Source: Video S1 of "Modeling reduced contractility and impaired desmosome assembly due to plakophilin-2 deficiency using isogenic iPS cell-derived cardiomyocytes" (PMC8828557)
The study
The authors made human iPS cell lines from a patient with arrhythmogenic cardiomyopathy who carries one frameshift copy of PKP2, the gene for the desmosome protein plakophilin-2. Genome editing gave matched lines with different PKP2 genotypes, which were turned into cardiomyocytes (heart muscle cells) as flat sheets.

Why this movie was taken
It follows one culture over time. The cells are the NHEJ line, with a 31 bp frameshift deletion in both PKP2 copies. Bright-field, no fluorescent marker, single panel. Fixed positions at specific coordinates in the same dish were filmed on days 14, 18 and 28 of differentiation; these are separate clips, not continuous time-lapse. Cultures were not purified, so other cell types may be present; serum-containing medium was introduced on day 14. Frame interval and scale are not given for the movie.

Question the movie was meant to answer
What do the cell sheet and its movement look like in each clip, and do they differ between days?

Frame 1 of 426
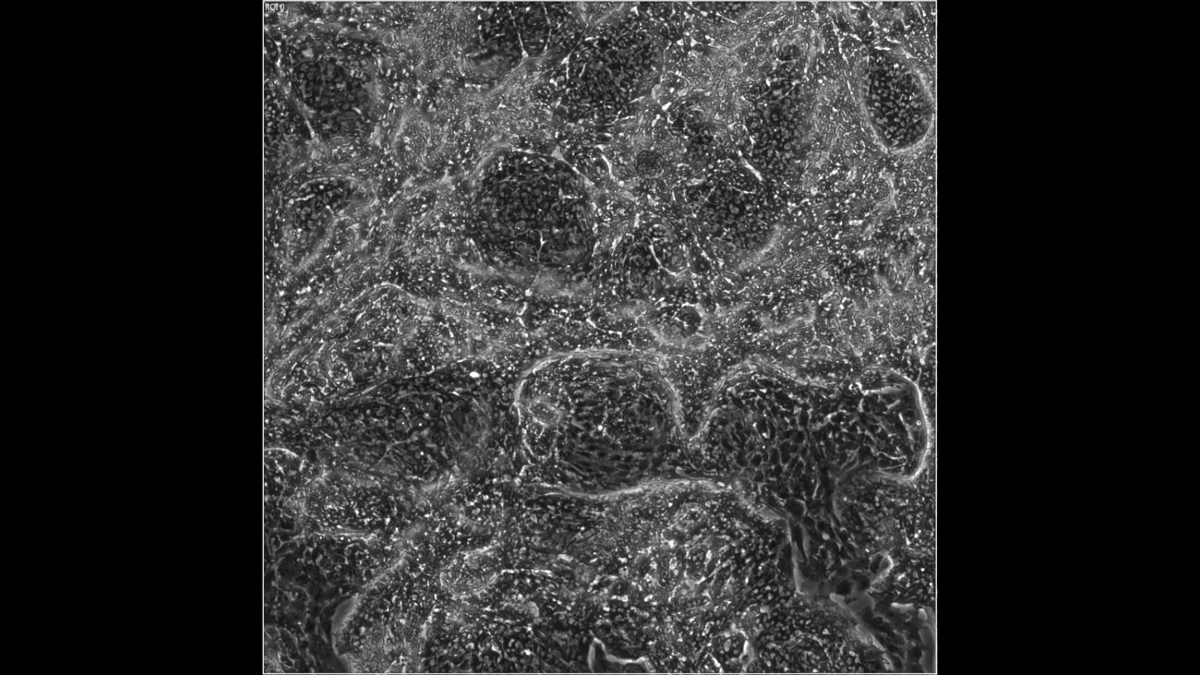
This culture is a sheet of cardiomyocytes made from human iPS cells, probably mixed with other cell types because it was not purified. Working heart muscle cells shorten when calcium triggers their sarcomeres, and each beat pulls on the neighbours. Adherens junctions couple actin across the contacts, while desmosomes anchor the desmin filaments. In desmosomes, plakophilin-2 sits under the membrane, helping to cluster the cadherins desmoglein-2 and desmocollin-2 and recruit desmoplakin. Frameshifts in both PKP2 copies should leave these cells with little or no working protein, so the clips ask whether the sheet can stay together under its own pull from day 14 to day 28.

At the start, presumably day 14, the cells still form a largely continuous layer, so other adhesions or the matrix are evidently holding much of it. The layer is uneven: dense, granular tissue surrounds rounded patches where cells look flatter or more sparsely packed. Thick, smooth, curved rims border several patches, as expected if tissue is bunched or under tension there, though uneven seeding or non-muscle cells could also produce them. Toward the lower right, cells stretch into a loose mesh leading to what may be a cell-poor gap. A still frame cannot show whether the sheet is beating.

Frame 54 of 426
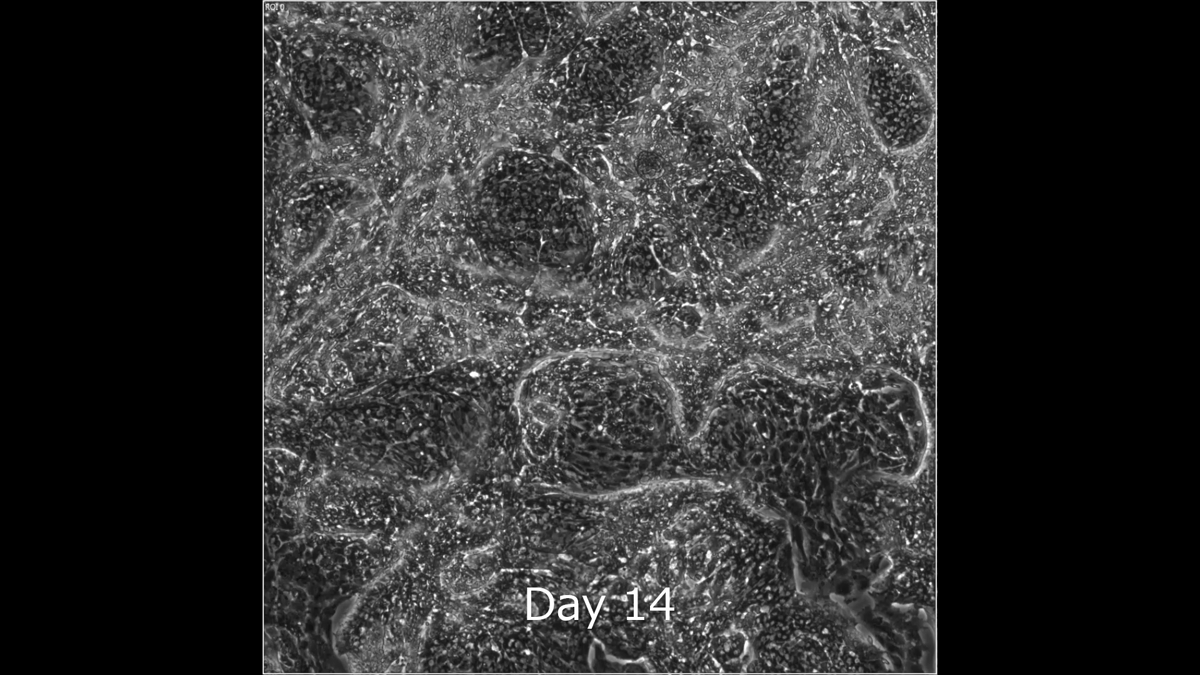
The cardiomyocytes are beating: strands of dense granular tissue shorten and recoil over and over while the flat, rounded patches between them stay almost still. By frame 54 the strand beside the upper-left patches has contracted about three times, as have the tissue between the central patches and the dense tissue at lower left, and the dense tissue on the right is starting a third beat. Each beat shrinks a strand's area by roughly 1% on average. The label now confirms day 14; the genotype is not shown.

The strands do not beat together. Each repeats roughly every 20 frames, but the right-hand tissue peaks about ten frames after the upper-left strand at first and about six frames after it on the next beat. A drifting lag suggests separate pacemakers with weak or no electrical coupling between strands, although conduction that varies from beat to beat is possible. The still patches are probably non-muscle or poorly contractile cells, which are tugged slightly at their edges. No contact opens, so the adhesions in this sheet hold this level of pull despite the expected lack of working plakophilin-2.

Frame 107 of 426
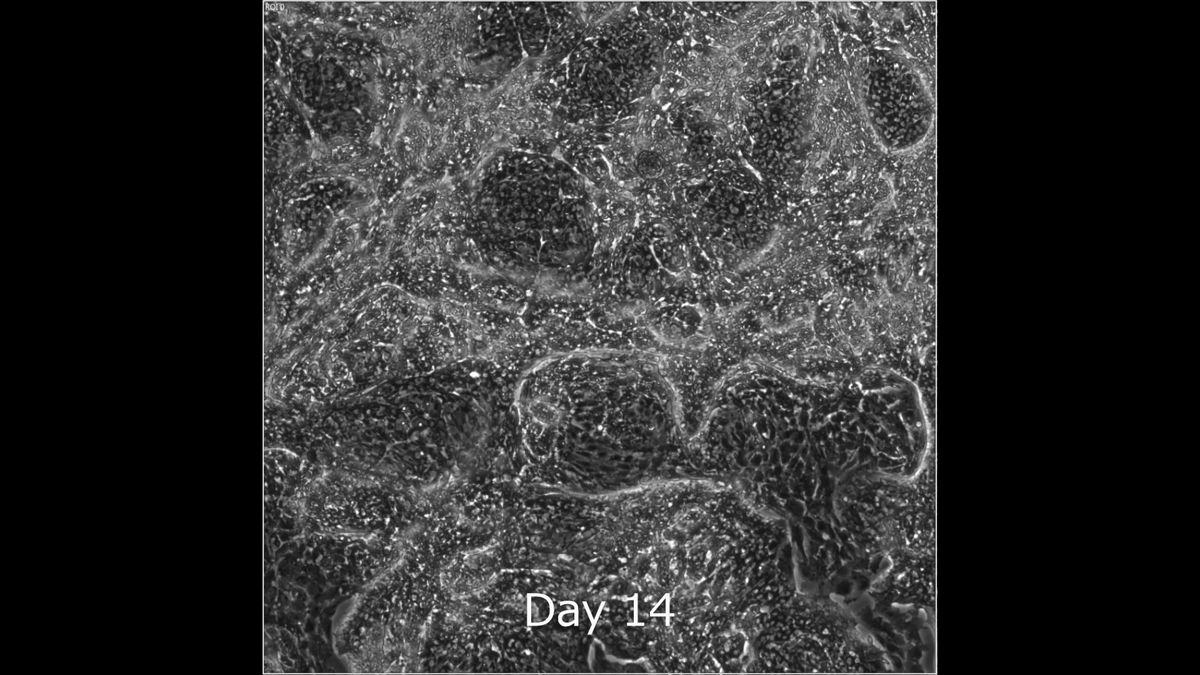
The dense strands keep beating, each still on its own schedule. The upper-left strand contracts at about frames 72 and 92, the right-hand tissue at 56, 83 and 105, and the lower-left tissue at 61, 80 and 100, while the flat patches and the loose mesh barely move. The lag from the upper-left to the right-hand tissue has changed again, from about 3 frames to 11 and then 13, which strengthens the reading that these regions are not locked to a single pacemaker.

Uncoupled beating could arise because the sparse patches separate the muscle into islands, because non-muscle cells conduct poorly, or because gap junctions are few. In rat cardiomyocytes, silencing plakophilin-2 lowers connexin-43 and slows conduction [PMC13148952], so its loss might contribute, but nothing here reports it. The rims keep their shape through repeated beats and no contact opens, so the strands hold at least their own small contractions.

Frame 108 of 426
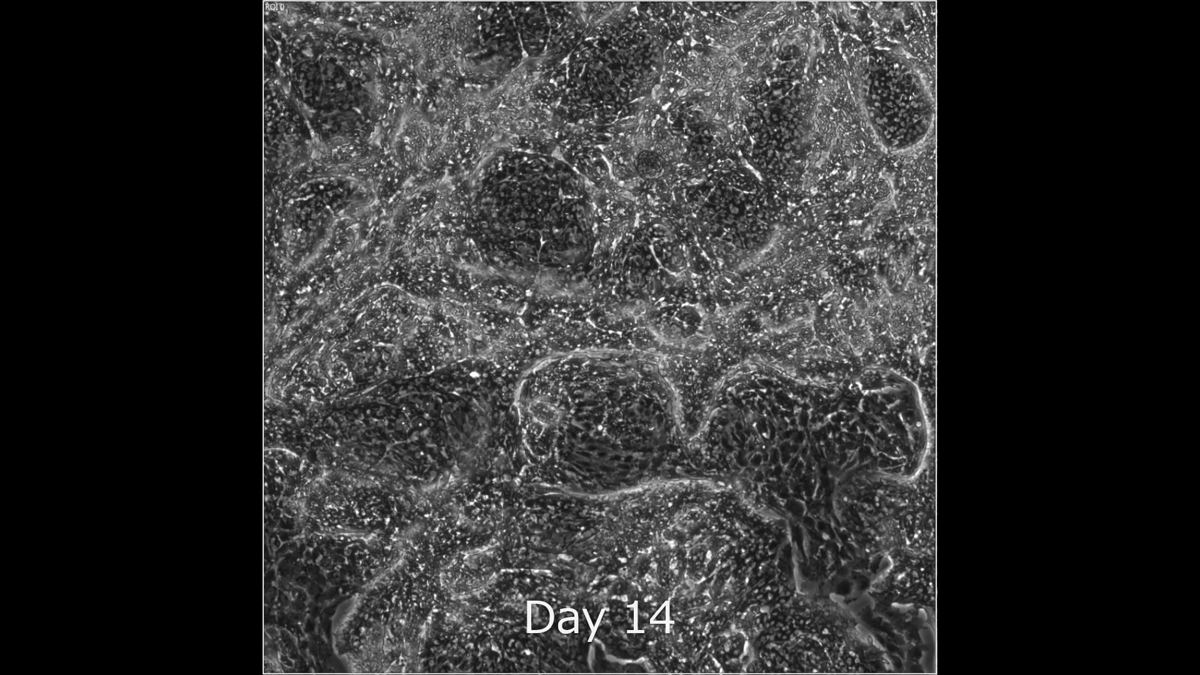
The dense strands are caught in different parts of their cycles. In this single step the right-hand tissue is still relaxing from a beat that peaked about three frames earlier, the strand at the upper left is just starting to shorten, and the lower-left tissue lies almost at rest. The displacements are slight, but moving and resting areas can be told apart.

Opposite phases at the same instant are what independently paced or poorly coupled strands would show, as the drifting lags suggested. The flat patches between them stay still, and the contacts hold the day 14 arrangement as one strand lets go and another begins to pull.

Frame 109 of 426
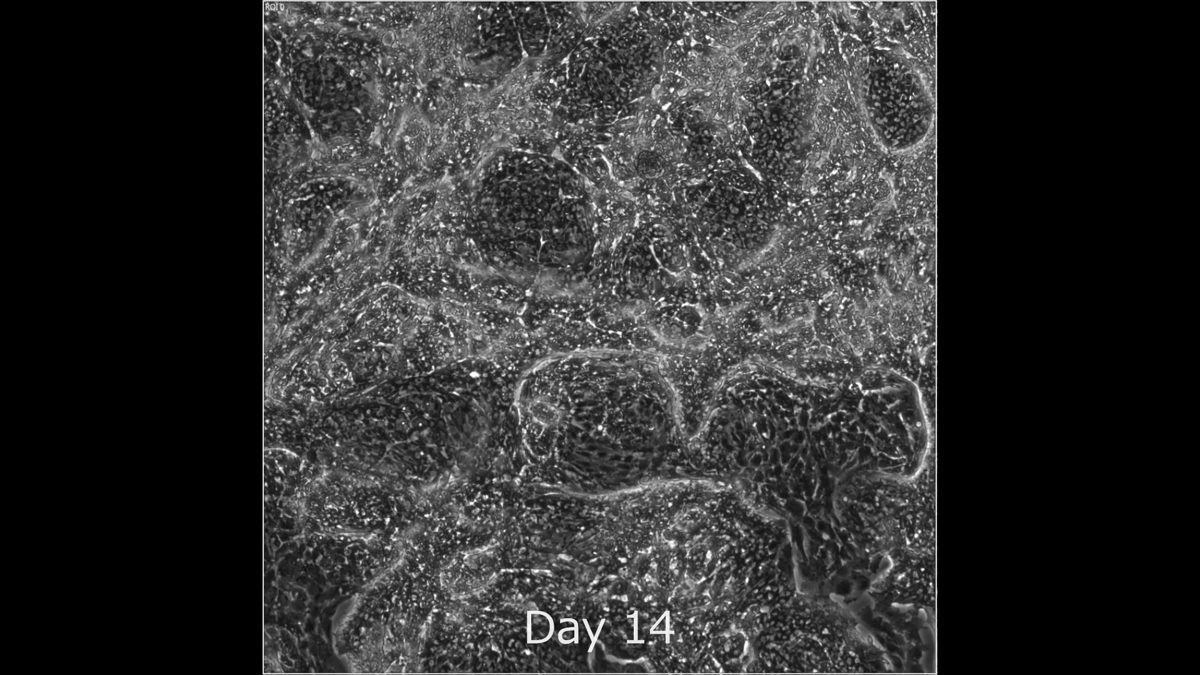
The upper-left strand of cardiomyocytes is accelerating into a contraction: it moves about twice as far in this step as in the last, while the right-hand tissue goes on relaxing and the lower-left tissue stays at rest. Rising calcium in that strand is presumably shortening its sarcomeres before its neighbours across the sparse patches are activated, but no calcium reporter shows this.

The thick rims, the notch of dense tissue between the central patches and the loose mesh keep their form. The pull therefore stays mostly inside the strand, and no contact opens. The day 14 layer is a mostly connected sheet whose muscle contracts strand by strand rather than as one.

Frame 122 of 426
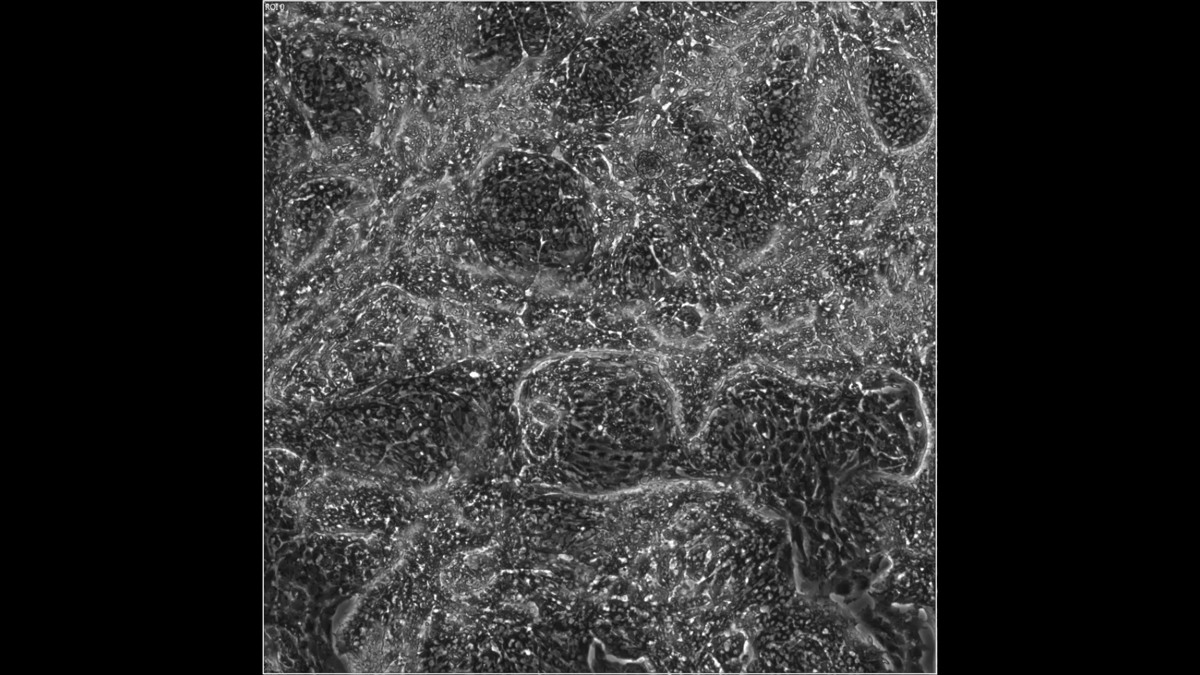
The contraction travels through no common front: the strands fire one by one. The upper-left strand reaches full shortening at about frame 111, the tissue between the central patches at about 115 and the lower-left tissue at about 120, just as the right-hand tissue begins its next beat. The rounded patches stay nearly still throughout. This sequence fits separate rhythms drifting past one another better than a fixed wave, because the lags differed in earlier beats.

The day 14 caption has gone, and the uncovered area shows granular tissue continuing beneath it, with a curled edge at the lower margin that may be a fold or the border of a small gap. The layer is mostly connected there too, and it stays so through each beat despite the expected lack of working plakophilin-2.

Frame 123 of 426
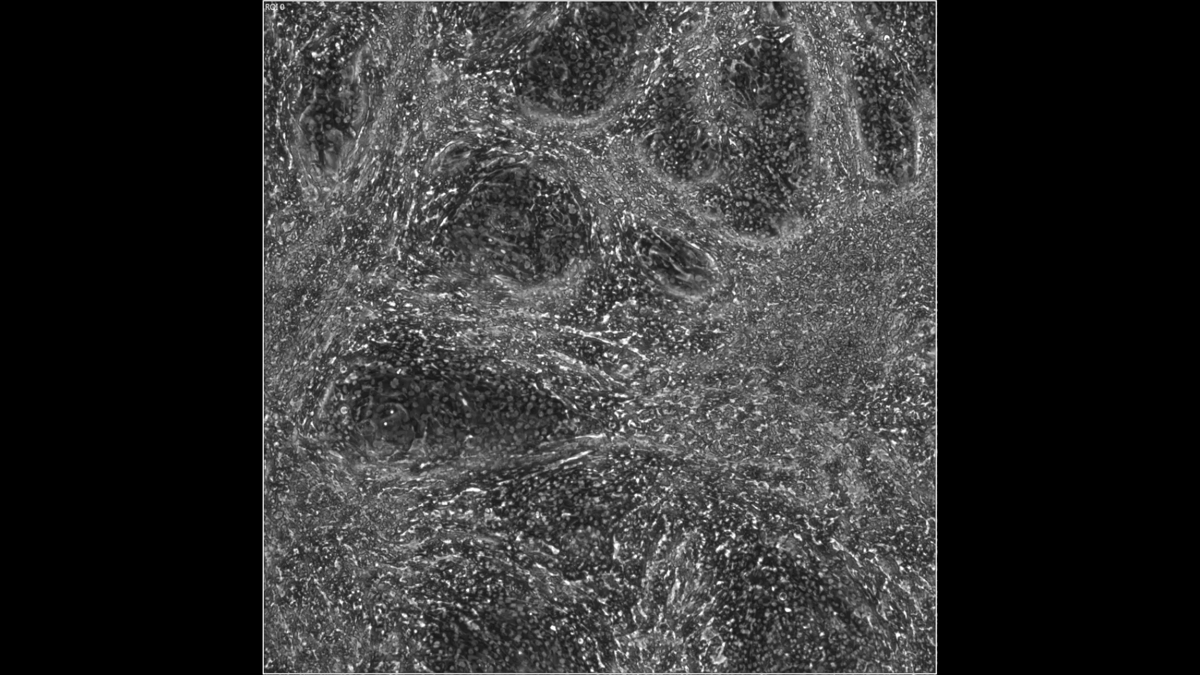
The culture has probably been remodelled over days rather than in one frame step: the movie cuts to another clip, likely day 18, although no day label is visible. Several sparse patches in the upper half and one at lower left have rough counterparts here, consistent with the same marked position, but alignment is imperfect.

If it is the same position, the sheet has become more continuous. Granular tissue now occupies the former loose mesh and possible gap, the thick rims of the lower patches are gone, and elongated cells run in bands around the remaining patches. Spreading or dividing non-muscle cells, perhaps helped by the serum added on day 14, could have filled the space, or the beating strands could have drawn tissue across it. Lack of working plakophilin-2 has evidently not torn this area open, and one image after a cut cannot show how the new layout beats.

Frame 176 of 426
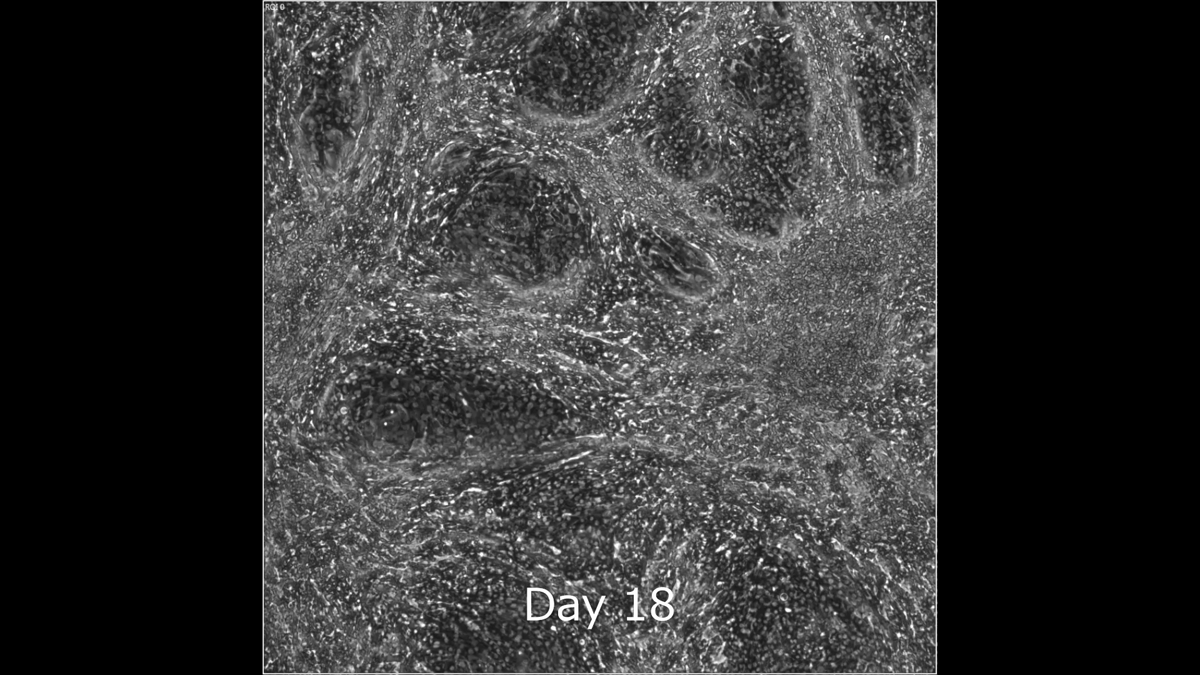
Most of the dense tissue is now beating, and to one shared rhythm. The fine-grained tissue on the right shortens at about frames 129, 152 and 176. The left-hand tissue follows 7 to 9 frames later, and the lower-left tissue about 14 frames later, with the same lag on each beat. The label confirms day 18. Area shrinks on average by about 2% at each beat on the right and 3% at lower left, more than at day 14, and the tissue moves by up to nearly 1% of the width of the field.

A fixed lag at a common interval of about 23 frames means these regions are probably coupled electrically, with activation spreading along the continuous tissue. In a repeating cycle the order alone does not show where it starts. Better gap-junction contact as the layer closed could explain the change from day 14. The flat patches still hardly move, so they are probably non-muscle or poorly contractile. No contact opens under these larger beats, so the remaining adhesions carry them here without working plakophilin-2.

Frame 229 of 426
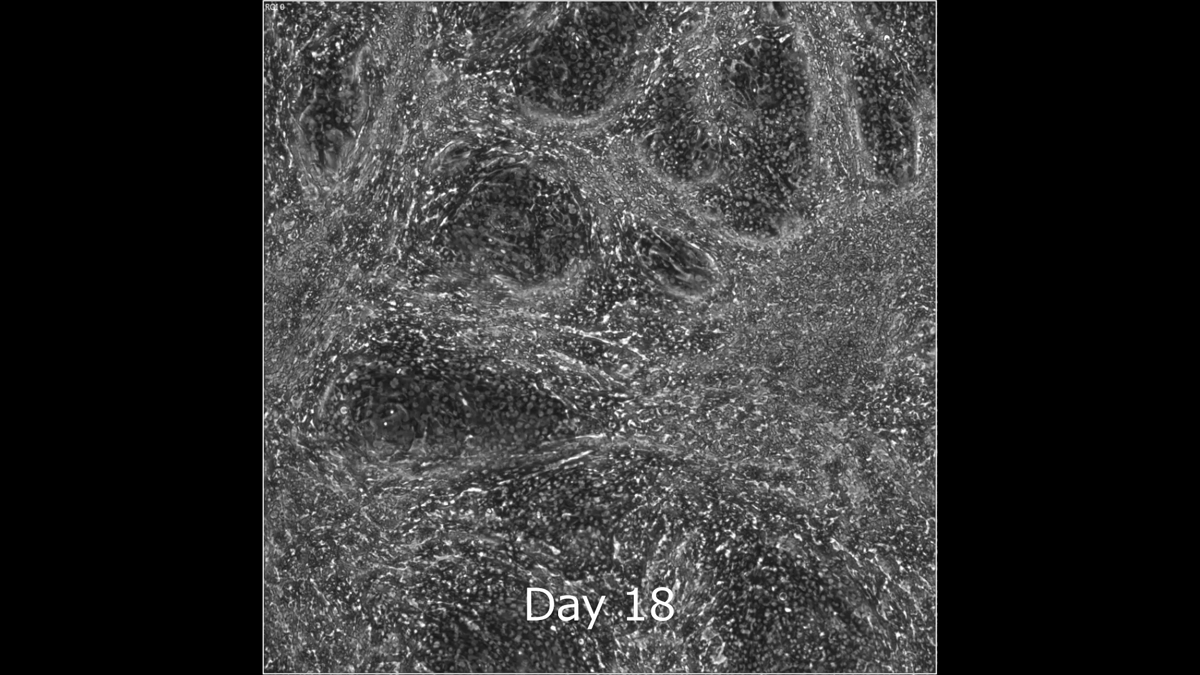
The day 18 cardiomyocytes repeat the same sequence with little variation. The right-hand tissue contracts at about frames 176, 199 and 222, the left-hand tissue 7 to 9 frames after each of the first two and again at the end, and the lower-left tissue at about 190 and 213. Neither the interval of about 23 frames nor the lags drift, unlike the strands at day 14. Independent pacemakers would be unlikely to stay in step for this long, so this supports electrical coupling through the continuous tissue.

The band of elongated cells between the sparse patches is carried along in time with the right-hand tissue, but by less, and the centres of the patches stay nearly still. Pull therefore reaches the neighbours and fades in flatter tissue, perhaps because those cells do not contract and are anchored to the dish. No contact opens.

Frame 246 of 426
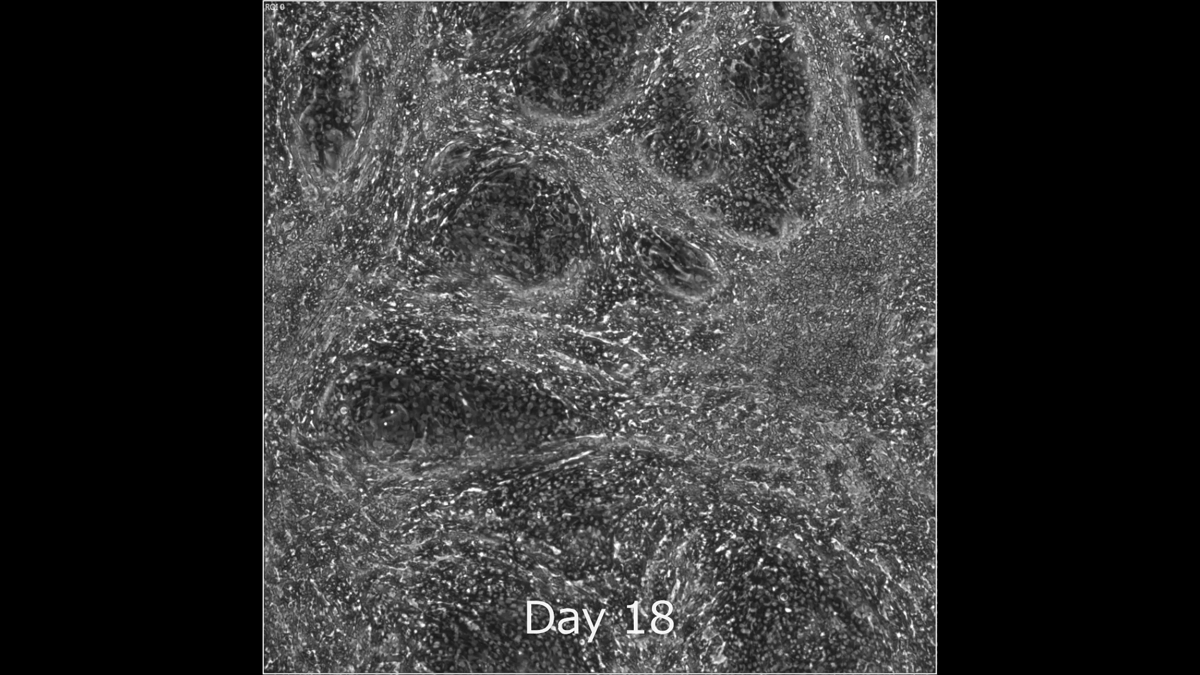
One full turn of the shared beat crosses the sheet: the left-hand tissue peaks at about frames 230 to 231, the lower-left tissue at about 237, and the right-hand tissue rests and then contracts to its peak at 246. At that peak the coarse granules on the right give way to a finer, smoother texture and the rim of the sparse patch above is drawn slightly, as expected when shortening cells thicken and pack together.

The outline of the upper-left patch changes because the beating strand beside it pulls on its rim. The two sides are active at different times but at the same interval, which fits delayed conduction between coupled regions. The elongated band between them moves less, probably because it is largely passive. No contact opens, so adhesion holds through the cycle despite the expected lack of working plakophilin-2.

